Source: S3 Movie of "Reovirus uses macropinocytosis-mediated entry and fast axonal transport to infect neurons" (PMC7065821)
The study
The authors grow primary neurons from embryonic rats, add purified, fluorescently labelled reovirus, and use live imaging and small-molecule inhibitors to study how the virus enters neurons and moves inside them.

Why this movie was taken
Moving virus spots varied widely in brightness, so the authors wanted to know how many particles a spot holds. Two batches of virions of strain T3SA+ were labelled separately, one with Alexa Fluor 488 (green) and one with Alexa Fluor 647 (red), mixed 1:1 and added to cortical neurons for about 30 min; the inoculum was then washed off. No inhibitor is mentioned. Both colours were recorded simultaneously in a single confocal optical section at 37°C, about 0.26 s per frame; the printed clock runs from 0.0 to 38.9 s. Green and red overlap appears yellow. The neurons themselves are not labelled. Yellow circles are drawn by the authors to track selected spots. One panel; scale bar 5 µm.

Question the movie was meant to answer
How do the green and red virus particles move in the neurons, and how do the two colours relate to each other in moving spots?

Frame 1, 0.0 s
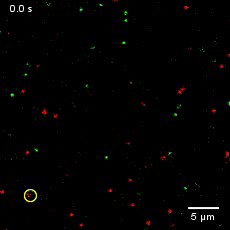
Reovirus virions have just been given about 30 min to bind and begin entering cortical neurons, and the unbound inoculum has been washed away, so these spots are probably mostly particles attached to or inside unlabelled somata and neurites. Each virion is a non-enveloped capsid about 85 nm across, below the resolution limit, so a spot could be one particle or several sharing a compartment. From other work, strain T3SA+ binds sialic acid and protein receptors through its σ1 attachment protein, is taken up by endocytosis, and is uncoated by proteases in acidified endosomes. In neurites, dynein and kinesin pull such compartments along microtubules, often at around a micrometre per second, fast enough to follow here.

Separate labelling tests how carriers are loaded: if one carries several virions, some should hold both Alexa 488 and Alexa 647 and move them together, whereas singly loaded carriers should show one label only. At this moment nearly all clear spots carry a single label, and even close neighbours remain distinct, such as an Alexa 488/Alexa 647 pair about 1.5 µm apart. The circled spot is a dim Alexa 647 one. Same-label spots could still hold several virions, and one frame cannot separate surface-bound, stalled and transported particles.

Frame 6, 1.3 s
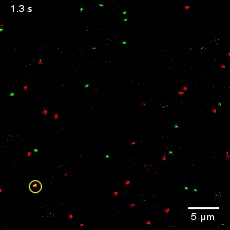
At least one moving carrier holds both virion batches. The circled spot, dim and apparently Alexa 647 only at the start, shows overlapping Alexa 488 and Alexa 647 from about 0.5 s, so my earlier single-label reading was premature. Over 1.3 s it travels roughly 1.8 µm (about 1.4 µm/s) in one direction with both labels together, which is directed rather than diffusive and probably motor-driven along a microtubule. Both signals strengthen as it moves and no separate Alexa 488 spot is seen joining it, so the carrier more likely rose into the optical section already loaded than fused with another here. At least two virions sharing one endosome, or entering as a clump, would explain this.

Single-label spots move too: a central Alexa 488 spot stays put for about 0.5 s, then covers nearly 2 µm. Many others barely shift, consistent with surface-bound or stalled virions.

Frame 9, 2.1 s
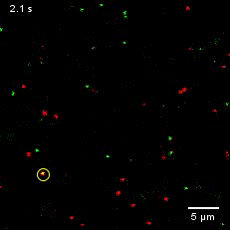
The carrier holding both virion batches is now on a faster, sustained run. The circled spot covers about 2.3 µm in 0.8 s, roughly 3 µm/s, about twice its earlier average. Its steps are nearly equal, with no pause or reversal, as expected of motors hauling a vesicle along a microtubule rather than diffusion. Alexa 488 and Alexa 647 stay overlapped throughout, so the virions travel as one cargo, and chance crossing of two independent particles becomes much less likely. The speed is high but ordinary for neurons: in sensory axons retrograde endosomes average about 1.9 µm/s and reach 5 µm/s, and their speed does not reveal how many dyneins are active (PMC4674899). Without labelled neurites, the motor and its direction relative to the soma remain unknown.

An Alexa 488-only spot runs about 2.2 µm at a similar speed in nearly the opposite direction, so fast transport does not require both labels. Another Alexa 488 spot closes on its neighbour, but both remain distinguishable, so this is proximity, not shown fusion. The nearby mixed pair barely moves.

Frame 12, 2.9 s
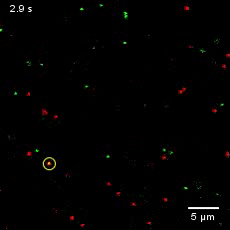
The carrier holding both virion batches keeps going the same way but slows at the end of the interval. It covers about 1.9 µm in all, with two steps near 3 µm/s and then one near 1 µm/s. A brief slowing like this is common in motor transport and could reflect motors detaching, opposing motors pulling back, or an obstacle on the microtubule. Alexa 488 dims relative to Alexa 647, then partly recovers, and no spot splits off, so the virions still share one carrier.

Alexa 647-only carriers now run too, so neither label determines motility. One covers about 2.3 µm, and another appears to jump about 1.4 µm between successive frames and then nearly stops. An Alexa 488-only spot moves about 2 µm as run, pause, run, ending about 1.2 µm from a slower Alexa 488/Alexa 647 pair. All three remain separate, so the frames show no fusion. Many neighbours stay put, which makes culture drift an unlikely cause.

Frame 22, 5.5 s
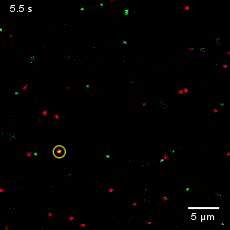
The carrier holding both virion batches backs up briefly, then resumes its original course. From 2.9 to 3.4 s it runs about 1.4 µm backwards, starting near 4 µm/s, and retraces its outward path. It has turned again by 3.7 s, passes within about 0.1 µm of its 2.9 s position at 4.2 s, and is about 4 µm from the turning point by 5.5 s. The forward steps reach 2 to 3 µm/s, with a near-stop at 5.0 to 5.2 s. Following the same line out, back and out again suggests one track, or neighbouring tracks in one neurite. The carrier probably bears both dynein and kinesin, with the backward-pulling motor winning only briefly; vesicles carrying both motors reverse without any added regulator in a purified system (PMC10662051). Alexa 488 and Alexa 647 stay overlapped through both turns, strengthening the case for one shared carrier.

Other carriers differ. An Alexa 488 spot crosses past an Alexa 647 spot in the mixed group and settles just beyond it, about 0.9 µm away, so brief proximity does not mean shared cargo. An elongated Alexa 488 spot resolves into two about 1 µm apart, then closes up again, so same-label spots can hide several particles.

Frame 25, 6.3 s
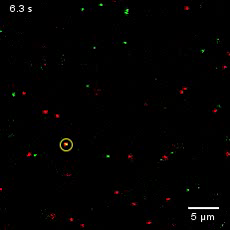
The carrier holding both virion batches continues forward, on its original course, without pausing. It covers about 1.6 µm in 0.8 s along a nearly straight path, with two steps near 1.8 µm/s and then one close to 2.5 µm/s. Sustained forward travel argues that its backing up was a short interruption, after which the original direction prevailed, rather than a lasting switch of motor or track. The speed changes could reflect local drag or intermittent pulling by opposing motors. Alexa 488 and Alexa 647 remain overlapped; by 6.3 s Alexa 488 sits slightly ahead, perhaps because virions occupy different parts of the compartment, though the shift is near the resolution limit.

Single-label carriers move less regularly. One Alexa 647 spot makes most of its roughly 1 µm advance in a single step, then stalls. The neighbouring Alexa 488/Alexa 647 pair near the edge shifts in different directions and then nearly stops, so those two do not share a carrier. Other spots appear abruptly, probably entering the optical section, and cannot be tracked reliably.

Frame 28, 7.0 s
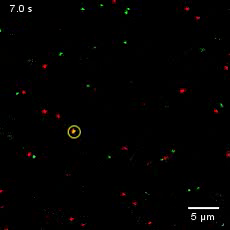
The carrier holding both virion batches speeds up on its forward run. It travels about 2.5 µm in 0.8 s along a nearly straight line, with steps near 2.7, 3.9 and 2.9 µm/s and no pause. Processive motors on one microtubule track would explain this; the faster step may reflect lower drag or less opposition from the motors that briefly pulled it back earlier. The slight lead of Alexa 488 fades as the two signals overlap almost fully by 7.0 s, so the earlier offset is weak evidence for virions sitting in different parts of the compartment.

Single-label carriers change grouping too. Two Alexa 647 spots about 0.8 µm apart close into one elongated spot, which could be fusion but equally two compartments too close to resolve. An elongated Alexa 488 spot opens into two, confirming that same-label brightness can combine separate particles. Another Alexa 647 carrier pauses, then moves about 1.3 µm in one step and changes course. An Alexa 488 spot nears an Alexa 647 neighbour but stays about 1.1 µm away.

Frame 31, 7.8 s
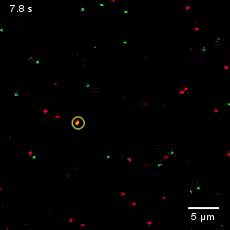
The carrier holding both virion batches keeps to its forward course but at a gentler, steadier pace. It covers about 1.5 µm in 0.8 s, in three steps of about 0.4 to 0.6 µm (roughly 2 µm/s), with no pause. Slower but uninterrupted travel fits processive motors meeting more drag or partial opposition, rather than detachment. Alexa 488 and Alexa 647 stay overlapped.

The two Alexa 647 spots that closed into one elongated spot reopen by 7.8 s, about 0.9 µm apart, so fusion now looks unlikely and they were probably separate compartments passing close together. Mixed neighbours part as well. An Alexa 488 spot near the edge moves about 1.1 µm away from an Alexa 647 spot that stays put, and another Alexa 488 spot leaves the mixed group. An Alexa 647-only carrier covers about 1.8 µm, fastest at the end. Shared motion, rather than closeness, is what marks the circled virions as one cargo.

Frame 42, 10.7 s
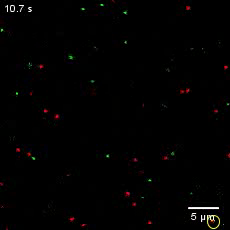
The first carrier holding both virion batches probably leaves the optical section while still running. It covers about 2 µm between 7.8 and 8.4 s (roughly 3 to 4.5 µm/s) as Alexa 488 and Alexa 647 spread and fade together, and it is gone by 8.6 s. Joint fading with blurring suggests the neurite track carried it out of focus. Simultaneous bleaching of two different dyes, or virion disassembly, is less likely.

A second carrier holding both labels travels into view across the field edge at about 9.1 s. It covers about 1.5 µm by 9.9 s with Alexa 488 and Alexa 647 overlapping from 9.4 s, then barely moves and is the one now circled. It lies too far away to be the first. Its halt so soon after a directed approach shows that sharing a compartment does not guarantee sustained transport; the scale label partly covers it, so its brightness and small movements cannot be judged.

An Alexa 488-only carrier leaves the mixed group in a run of about 1.2 µm, idles for over a second, then advances again, consistent with intermittent motor engagement. The nearby pair of Alexa 647 spots remains resolved and nearly stationary, again arguing against fusion.

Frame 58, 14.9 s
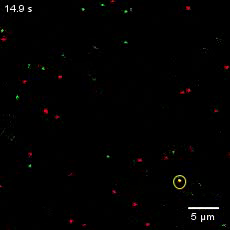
The second carrier holding both virion batches switches from near-rest to fast transport. It shifts by under about 1 µm between 10.7 and 12.8 s, then runs about 5.3 µm by 14.1 s (roughly 4 µm/s), and slows to about 2.6 µm/s by 14.9 s without turning back. Motors probably engaged fully or a local obstacle cleared, so its earlier near-stillness was a pause rather than a lack of transport capacity. Alexa 488 and Alexa 647 overlap clearly along the visible run; the scale label hid the spot during its rest, so the apparent brightening is not biological evidence. Such common motion makes shared cargo a recurring feature rather than a single case.

Single-label cargo can run equally far. The Alexa 488-only carrier that left the mixed group creeps and rests, then from 12.8 s covers about 6.4 µm at close to 4 µm/s and reaches the field edge at 14.4 s. An Alexa 647-only spot is more intermittent, moving about 1 µm by 11.5 s, stalling for about 1.3 s and creeping on. The close Alexa 647 pair stays put, which excludes culture drift as the cause of these runs.

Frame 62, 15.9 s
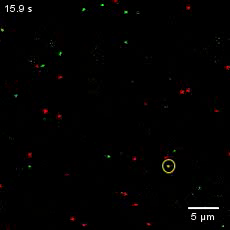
The second carrier holding both virion batches stays in transport and regains speed without pausing or reversing. It covers about 3 µm in 1 s: two steps near 2 µm/s, then about 3 and finally 4 to 5 µm/s. The slowdown at 14.9 s was therefore temporary, perhaps local drag or fewer engaged motors, rather than the end of the run. Its path bends gently, as expected if it follows a curved microtubule or neurite. Alexa 488 and Alexa 647 stay together through these changes and dim at the end, perhaps with slight defocus, so the virions behave as one cargo. It comes within about 1.5 µm of an Alexa 647 spot and a nearby Alexa 488 spot, both almost stationary, with no sign of merging.

Single-label spots are less steady. A central Alexa 647 spot advances about 0.5 µm, then creeps. Another seems to jump about 1.7 µm in the last step, but a faint signal already lay near its new position, so a second particle coming into focus is equally possible.

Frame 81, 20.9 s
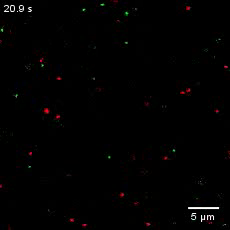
The second carrier holding both virion batches passes a stationary Alexa 647 spot and ends its visible run much as the first did. It covers about 2.2 µm by 16.7 s (near 2.8 µm/s). At 16.4 s it lies so close to the stationary spot that the two cannot be separated, but it emerges beyond it with both labels at 16.7 and 17.0 s, dimming, and is gone by 17.2 s. The stationary spot remains and gains no clear Alexa 488, so the carrier passed without lasting fusion and probably left the optical section.

A third carrier, too far away to be the second, appears faintly at 16.7 s and shows overlapping labels from 17.2 s. It covers about 4 µm by 19.6 s, slow at first and then near 2 µm/s. Both labels fade after 18.8 s, Alexa 488 rather faster, so defocus is the likeliest reason that only Alexa 647 remains obvious; its later position, about 6 µm from the start, is less certain.

The central Alexa 647 carrier backs up about 1.2 µm, returns by 19.3 s, then fades, so bidirectional movement does not require both labels. An Alexa 488/Alexa 647 pair jostles within about 1 µm, overlapping at 20.1 s but apart by 20.9 s, so momentary overlap is not shared cargo.

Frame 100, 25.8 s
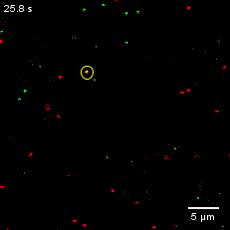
Another carrier holding both virion batches makes a short, fast run and then stops. It is clear, though dim, at 23.5 s, covers about 2.3 µm by 24.3 s (near 3 µm/s) and a further 3.5 µm by 25.1 s (over 4 µm/s), then hardly shifts by 25.8 s. Its two labels overlap throughout, so shared cargo recurs; whether this is the third carrier returning is unknown. Its straight path leads directly across a faint, stationary Alexa 488 spot, which stays behind, so the carrier passed it without merging. The abrupt stop probably reflects detached or balanced opposing motors, or an obstacle; disassembly is unlikely because both signals remain bright.

In the close Alexa 488/Alexa 647 pair, Alexa 647 vanishes by 22.4 s while Alexa 488 persists, supporting separate cargoes. Two Alexa 488 spots each become two, ending about 1.6 and 1.9 µm apart, either because unresolved neighbours separated or because another particle entered focus.

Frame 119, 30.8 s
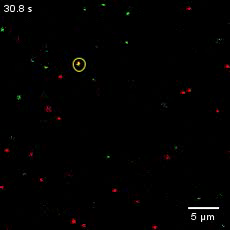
The circled carrier holding both virion batches was only paused: after just over 4 s in place since 25.1 s, it resumes along roughly its original course. It shifts by little more than measurement error until 29.2 s, then covers about 1.4 µm by 30.0 s (near 1.8 µm/s) and 0.6 µm more by 30.3 s, where it stops again. Motors probably re-engaged or a local block eased, and the kept direction favours one microtubule track. Alexa 488 and Alexa 647 stay together through rest and restart, supporting intact virions in a shared compartment.

Another dual-label carrier runs straight past a diffuse, stationary Alexa 647 spot. It appears dimly on one side at 29.5 s, overlaps the spot at 30.0 s and is dim on the far side at 30.3 s, covering about 3 µm at 3 to 5 µm/s. The Alexa 647 spot stays behind, so the two did not merge. One of two neighbouring Alexa 488 spots moves about 1.5 µm from the other by 28.7 s and then vanishes; an Alexa 488 spot further on was already present by 28.5 s, so it is a different particle rather than the mover's endpoint.

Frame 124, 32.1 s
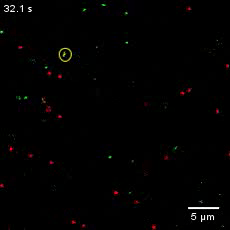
The circled carrier holding both virion batches restarts again after another near-stop. It creeps no more than about 0.5 µm until 31.6 s, then runs about 2.4 µm by 32.1 s (over 4 µm/s). Motors probably re-engaged together or a local obstacle cleared, giving the same stop-and-go transport seen in the other dual-label carriers. Alexa 488 and Alexa 647 remain associated, though slightly offset at 31.6 s. Both dim during the fast phase and recover only partly, more likely through defocus or motion than loss of virions.

Steady transport does not require both labels: an Alexa 647-only carrier covers about 3.2 µm without pausing, near 2 µm/s until its last step approaches 4 µm/s. An Alexa 488 spot briefly overlaps Alexa 647 at 31.1 s, but the two are apart from 31.3 s and about 1 µm apart by 32.1 s, so they were probably separate cargoes crossing. Another Alexa 488 spot settles beside a stationary one, but its preceding jump is too large to link confidently to one carrier.

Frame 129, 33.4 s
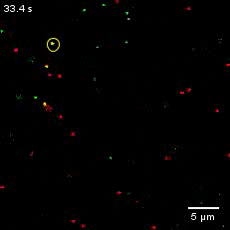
The circled carrier holding both virion batches ends its burst and returns to creeping. It covers about 2.1 µm by 32.6 s (near 4 µm/s), then only about 0.5 µm by 33.4 s. Its motors probably lost grip or met an obstacle. Alexa 488 and Alexa 647 separate slightly during the slowdown but overlap again by 33.4 s and regain brightness, supporting the view that the earlier dimming did not reflect virion loss.

An Alexa 647-only carrier makes the longer run, about 5.7 µm at a nearly constant 4 to 5 µm/s, so single-label cargo can sustain some of the fastest transport seen here.

In the mixed group, an Alexa 647 spot appears near a stationary Alexa 488 spot and closes on it; the labels overlap at 33.4 s. This could be endosome fusion, but one frame of overlap cannot exclude a crossing. Beside the diffuse Alexa 647 spot, the faint mixed signal lying where the passing dual-label carrier went dim brightens by 33.4 s. It is probably the same carrier, which had stalled just beyond the spot and is now coming back into focus.

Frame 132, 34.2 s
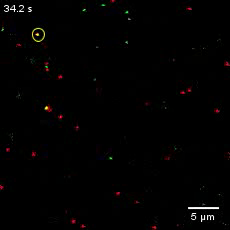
The circled carrier holding both virion batches leaves its creeping phase and runs again, keeping its earlier course. It covers about 2.9 µm in 0.8 s, starting near 4 µm/s and easing towards 3 µm/s in the last step. The renewed run without a change of direction suggests that the same motors re-engaged on the same track. Alexa 488 and Alexa 647 show only small offsets and overlap well by 34.2 s.

In the mixed group, the overlap I raised as possible endosome fusion does not last: by 33.9 s Alexa 488 stands alone between two Alexa 647 spots, and the arrangement holds at 34.2 s. Those particles were probably separate cargoes in close contact. By contrast, the bright dual-label spot beside the diffuse Alexa 647 signal creeps about 0.6 µm with both labels together, as a shared cargo should.

Single-label transport varies: one Alexa 647 carrier advances about 1.2 µm while slowing, and another moves forward about 1 µm and then partly back.

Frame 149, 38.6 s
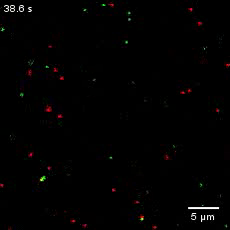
The circled carrier holding both virion batches runs out of the field. It covers about 4.1 µm by 35.8 s at nearly 3 µm/s, with Alexa 488 and Alexa 647 together, speeds up to about 4 µm/s and reaches the field edge by 36.3 s. Its track leads straight to the edge, so its loss says nothing about virion fate.

The dual-label carrier beside the diffuse Alexa 647 spot moves back across it, overlapping it at 34.5 s and emerging with both labels, about 1.7 µm on by 35.8 s, where it stalls. This roughly retraces the outward path seen at 29.5 to 30.3 s, so, if it is the same carrier, it has reversed. The Alexa 647 spot again stays behind. In the mixed group, Alexa 488 and Alexa 647 overlap almost without movement from 35.5 to 37.3 s but are about 1.5 µm apart by 38.6 s, so even an overlap lasting nearly 2 s is not shared cargo.

Elsewhere, an Alexa 647 carrier and an Alexa 488 one advance together, staying nearly 2 µm apart, probably on one neurite. A further spot with Alexa 647 appears behind the Alexa 488 carrier at 38.3 s and catches up by 38.6 s. A close Alexa 488/Alexa 647 pair also enters at the edge, moving about 1.3 µm in the last step.

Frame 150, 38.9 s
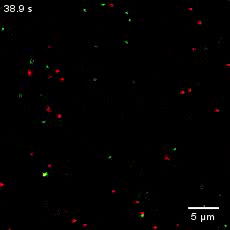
A spot carrying Alexa 647 now lies almost on top of the trailing Alexa 488 carrier of the advancing pair. It was separate, about 1 µm behind, at 38.3 s, and caught up at nearly 4 µm/s, so their overlap reflects one particle reaching another rather than cargo shared from the start. Fusion, side-by-side travel and overtaking all remain possible, because only two overlapping frames are available. The combined signal moves about 0.9 µm in this 0.26 s step, while the Alexa 647 carrier ahead advances only about 0.4 µm. The gap shrinks from about 2.0 to 1.6 µm, so leader and followers move independently, perhaps on the same neurite.

The close Alexa 488/Alexa 647 pair that entered from the edge shifts another 0.6 µm with its small offset, about 0.3 µm, unchanged, as expected of virions in one compartment. Most single-label spots hardly move, and a few appear abruptly, probably coming into focus.

Across the movie, carriers with either label or both run fast, pause and restart, and bidirectional movement occurs with one or both. Sustained joint travel shows that some carry at least two virions, while single-label spots leave their particle number open.

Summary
Reovirus virions taken up by neurons appear to travel in carriers, probably endosomes hauled by motors along microtubules; the neurites and compartments are unlabelled, so this is inferred from the motion. Most spots carry one label and barely move, as expected of surface-bound or stalled particles, while a minority make directed runs. The first circled carrier, with overlapping Alexa 488 and Alexa 647 from about 0.5 s, runs at about 3 µm/s, backs up about 1.4 µm between 2.9 and 3.4 s, then resumes its original course and fades from focus at 8.4 s. A second enters across the field edge at 9.1 s, rests until 12.8 s and runs until 17.0 s, passing a stationary Alexa 647 spot. Another runs from 23.5 s, rests for just over 4 s from 25.1 s, and alternates creeping with runs until it reaches the field edge at 36.3 s. Single-label carriers also run, pause and reverse. Stationary neighbours shift by only about 0.5 µm in 39 s, which excludes culture drift as the cause.

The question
Partly answered. Both virion batches move by fast, directed, stop-and-go and sometimes reversing transport, and some moving spots hold both labels. The overlap persists through a back-and-forth movement (2.9 to 6.3 s), a long run (13.3 to 15.9 s) and pause and restart (25.1 to 34.2 s), so these carriers hold at least two virions each. Overlaps elsewhere come apart, even one lasting from 35.5 to 37.3 s, and do not count as shared cargo. Single-label carriers move too, so mixed loading is not required. The movie does not give particle number: single-label spots may hold several same-label virions, and the circled carriers were selected, so their frequency is unknown.

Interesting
Carriers often pass or touch without merging, as at 16.4, 24.8, 30.0 and 34.5 s. Co-loading may therefore occur mainly at uptake or earlier, including as clumps, rather than by late fusion. One Alexa 647 spot does catch up with an Alexa 488 carrier at 38.6 s, but the movie ends before its fate is clear. Confidence is low over 39 s in one section. Adding the two labels sequentially, with volumetric imaging and endosome markers, would test this.

Some runs reach 4 to 5 µm/s, including an Alexa 647-only carrier covering 5.7 µm (32.1 to 33.4 s) and an Alexa 488-only one covering 6.4 µm (12.8 to 14.4 s). This is at the fast end for neuronal endosomes, which in sensory axons average about 1.9 µm/s and reach 5 µm/s; there, speed does not report the number of active dyneins (PMC4674899). The speed is fairly sure; its cause is not. Rab or LAMP1 labelling, combined with acute motor inhibition, would help.

The first carrier backs up for only half a second and then continues its original way, and a dual-label carrier that passes a diffuse Alexa 647 spot at 30.0 s probably returns along the same path from about 33 s. Another carrier pauses for over 4 s and restarts in its original direction. Opposing motors may thus compete briefly or switch for longer, while a pause need not change direction. This is moderately likely from few examples; imaging axons of known polarity with dynein or kinesin depleted would test it.

